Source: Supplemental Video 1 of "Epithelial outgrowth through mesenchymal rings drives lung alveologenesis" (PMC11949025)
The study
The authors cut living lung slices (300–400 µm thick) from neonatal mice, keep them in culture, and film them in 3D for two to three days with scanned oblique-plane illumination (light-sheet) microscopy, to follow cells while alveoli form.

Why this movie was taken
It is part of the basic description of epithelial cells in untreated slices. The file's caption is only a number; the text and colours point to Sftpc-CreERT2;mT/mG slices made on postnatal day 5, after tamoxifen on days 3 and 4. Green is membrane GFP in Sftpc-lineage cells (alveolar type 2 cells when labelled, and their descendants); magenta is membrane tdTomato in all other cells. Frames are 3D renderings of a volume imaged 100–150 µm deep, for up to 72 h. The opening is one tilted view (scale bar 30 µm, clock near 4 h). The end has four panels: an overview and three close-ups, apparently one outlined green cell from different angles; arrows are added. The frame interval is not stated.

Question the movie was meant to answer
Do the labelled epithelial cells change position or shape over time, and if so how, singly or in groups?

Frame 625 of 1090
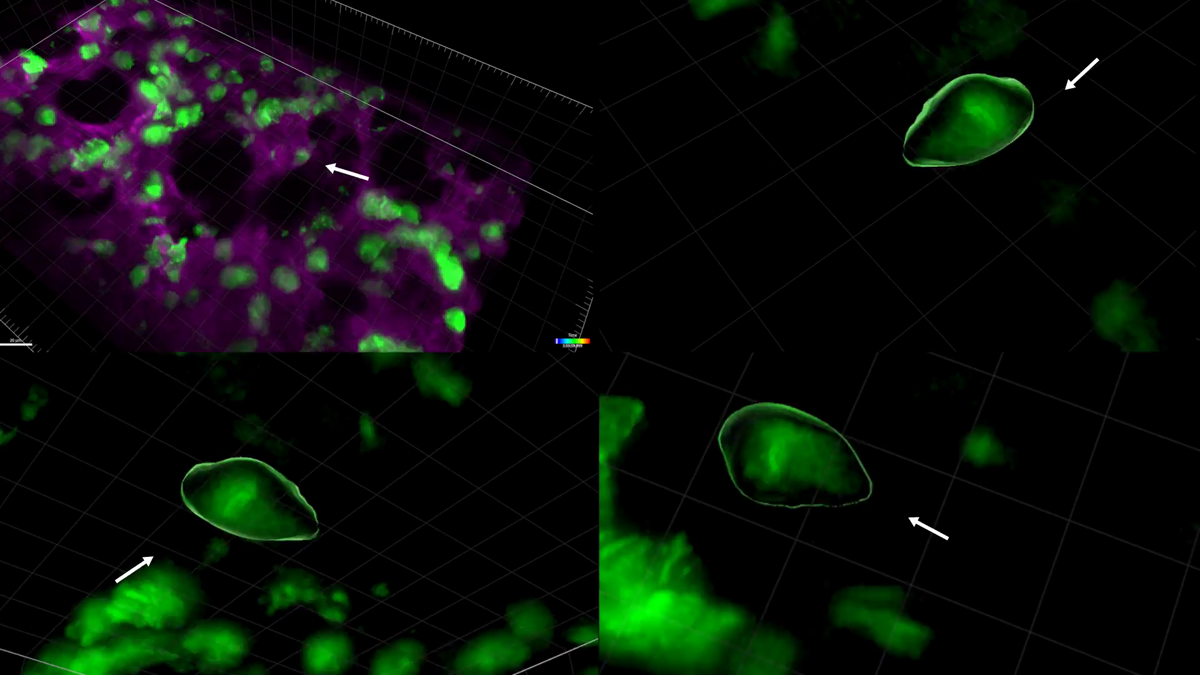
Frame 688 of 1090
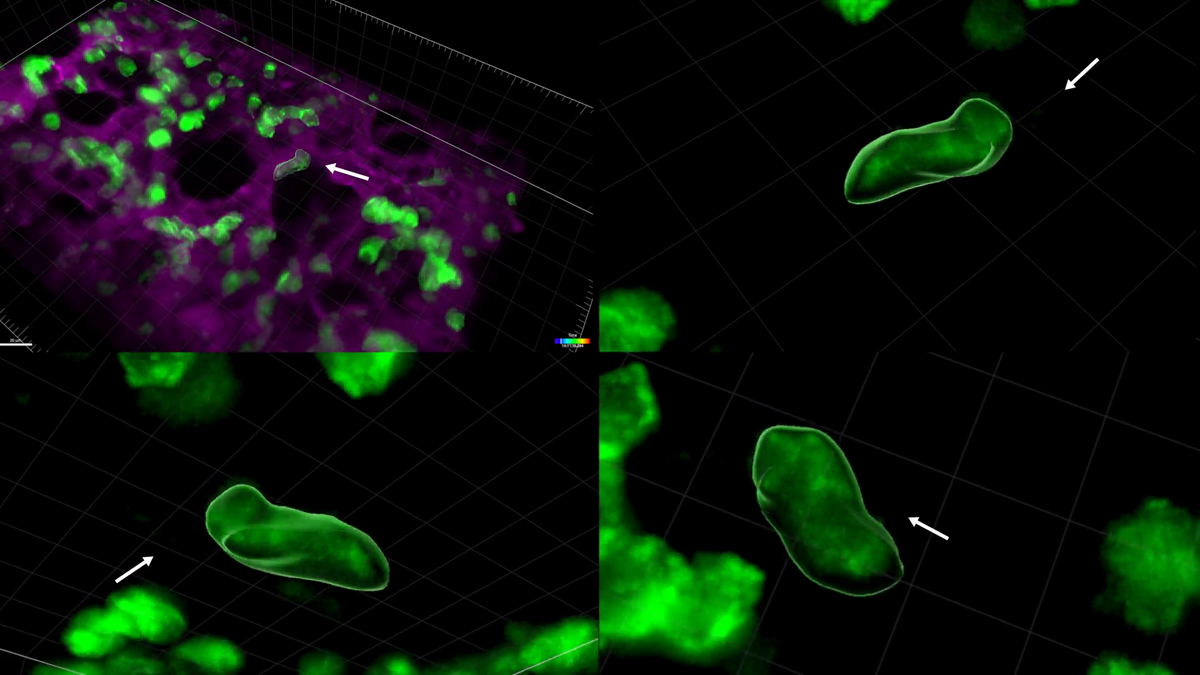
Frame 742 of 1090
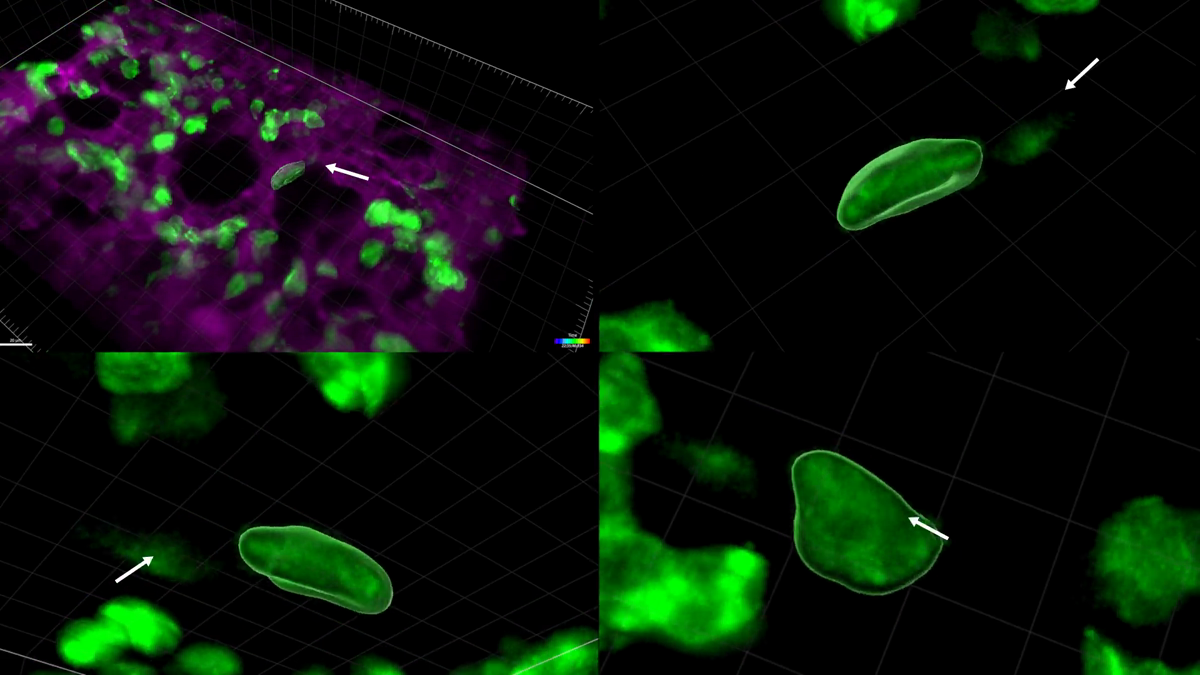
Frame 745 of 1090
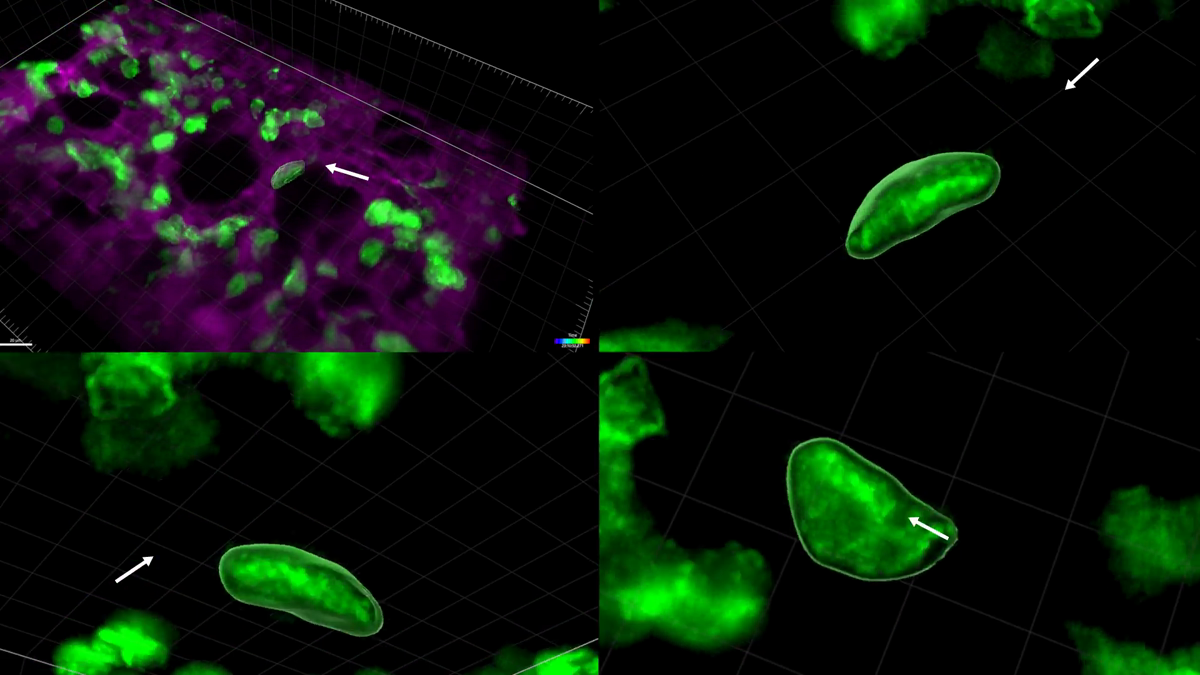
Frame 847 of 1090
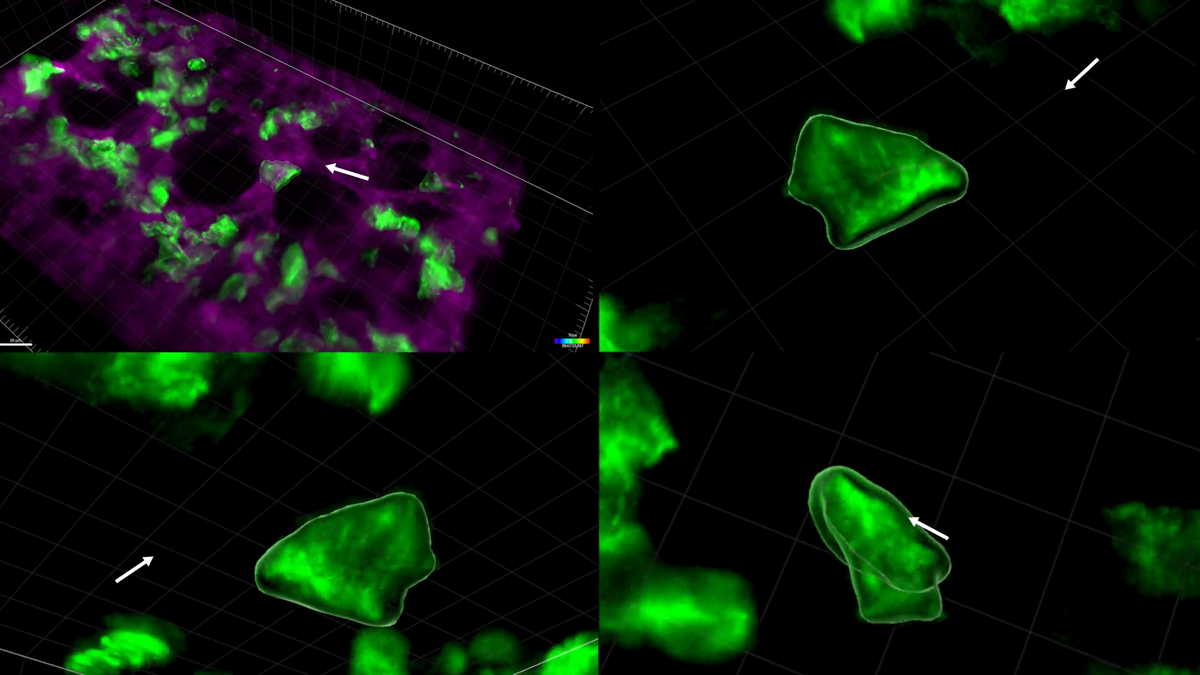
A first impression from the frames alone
Spreading proceeds through reversals: lengthen, shorten, widen, fold, send out an arm, partly withdraw it. Seen in three views: ovoid (625), bent elongated body (688-710), shorter broad plate (741-745), second-plane sheet (803-865), spiked sheet with an arm (955-1048), and a shorter arm with a sharp lobe (1081). Inference: the cell may test several directions and keep some adhesions, rather than flatten on a fixed path. The moving wall may supply part of the shape change.

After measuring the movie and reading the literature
One lung cell shifts, shortens, then spreads
In one filmed lung-lining cell, the cell first stretched along the airspace edge, then became shorter again about three quarters of a cell length further on, and later spread into a sheet; the apparent withdrawal of its arm is not established.

This rests on one cell of one. Three tests it needs could not be run: surface area from raw volumes, wall shear at the attachment, and the same measurement in other cells. My tracker gave no clean repeat among 35 tracks, but it also missed the known case, so that null means little. SV2, SV5 and SV6 were viewed only by eye, without a clear repeat.

The reader saw the outlined cell lengthen, shorten, widen, fold, send out an arm and partly withdraw it. I find one real reversal of length, one long expansion, and an arm whose withdrawal is not established.

The reversal comes first. By 13 h the cell is about 225 pixels long, up from about 140; by 18.7 h it is about 170, in three views. Raw green gives the same at five thresholds, and the unoutlined first pass shows the front drawing back. It ends before the field-wide jump at 743/745. Regional wall strain stays near 3% or less; the same code recovers synthetic stretches of 10 and 25%.

Whether surface is lost is not shown. The outlined area falls, but raw area at high threshold does not, and area in the first pass rises as the cell shortens and widens.

Relative to the wall, the front advances about 47 pixels and slips back about 9, while the rear advances about 20. The centre ends about three quarters of a cell length further on and creeps a little more afterwards. I read this as one crawling step; that it is active is inference. After 23 h the outlined area roughly doubles by 58 h.

The arm forms from about 50 h. Raw green precedes the outline and persists beyond it when the outlined arm is short, and the tip shows no net retreat. The surface also captures a separate speck.

The paper already shows this cell in Fig 2C and plots a sphericity dip in Fig 2D; its legend says 'migrating and spreading'. The plot recovers by about 12 h, earlier than the movie, and I cannot explain that. Fig 3 and the supplementary figure images were not viewed. Earlier slice imaging reported cells extending along alveolar walls (passages read).

What is left as new is small: in this one cell, length is partly given back while position is kept. The authors' 83 counted cells could test whether that is common.

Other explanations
Shares are for separate parts of the sequence and need not add to one.
1. Outline or threshold artefact. First shortening in length: unlikely (5%), five raw thresholds and an unoutlined view agree. Its area loss: open (50%), since it depends on threshold and view. Arm withdrawal and fast contour changes: likely (75%), raw green persists past the outline and a speck is captured.
2. Passive wall deformation: 12%. Regional strain is 3.4% or less against length changes of about +60% and -25%, and the synthetic control works; shear in depth or at the attachment is unmeasured, and the tracked points include the wall under the cell.
3. Testing several directions and keeping some adhesions (the reader's idea): 15%. The front overshoots and slips back, which it would predict; but the first phase has one axis and one net direction, and no adhesion signal exists here.
4. Rotation or projection change: 12%. Three views shorten together, which argues against it; the area rise in the first pass is what a partial roll could add.
5. Acquisition jump at 743/745: excluded as the cause of the first shortening, which precedes it; it may affect brightness afterwards.
6. Shedding or damage, given a faint green fragment behind the rear at 703-743: under 5%; the cell goes on to spread.

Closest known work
Nearest opened: PMC11949025 (source). Same cell; migration, spreading and a dip in sphericity are already there. Left as new: only the wall-corrected description that, in this 1 cell, length is partly given back while position is kept, before the sheet forms.
PMC6414680 (opened, passages only): live P3-P4 mouse slices; epithelial cells migrate, and a cell extends along an alveolar wall at 1.29 µm/h over 16 h (4 events in 12 fields). Same: elongation along an airspace wall. Differs: the passages read mention no shortening, rear advance or later flattening.
PMC8942371 (not opened; abstract opening): protrusion-retraction cycles with Rac1 and RhoA.
PMC3507925 (not opened; abstract): unstimulated cultured cells spread with extensive protrusion and retraction as area grows.
PMC7658195 (not opened; abstract opening): impaired epithelial migration in Vangl2 mutant slices.

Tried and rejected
First outline fill failed on gaps and grid lines and was replaced. BL areas from about 32 to 45 h, and all panels after about 59-64 h, include neighbours and are not used for the arm. BL raw-threshold values at 0-3 h picked up a wrong object. Raw arm-tip tracking failed after 54 h. Automatic tracking of other cells gave 0 of 35 clean repeats and did not recover the known reversal. Compaction inferred from brightness or area, claimed in my first draft, is withdrawn: area depends on threshold and view and green times area is not constant. SV3 and SV4 were not opened (Pdgfra-Cre tissue per their legends, SV4 fixed). No image or sheet was made of Figs 1, 3-7 or S1-S5.

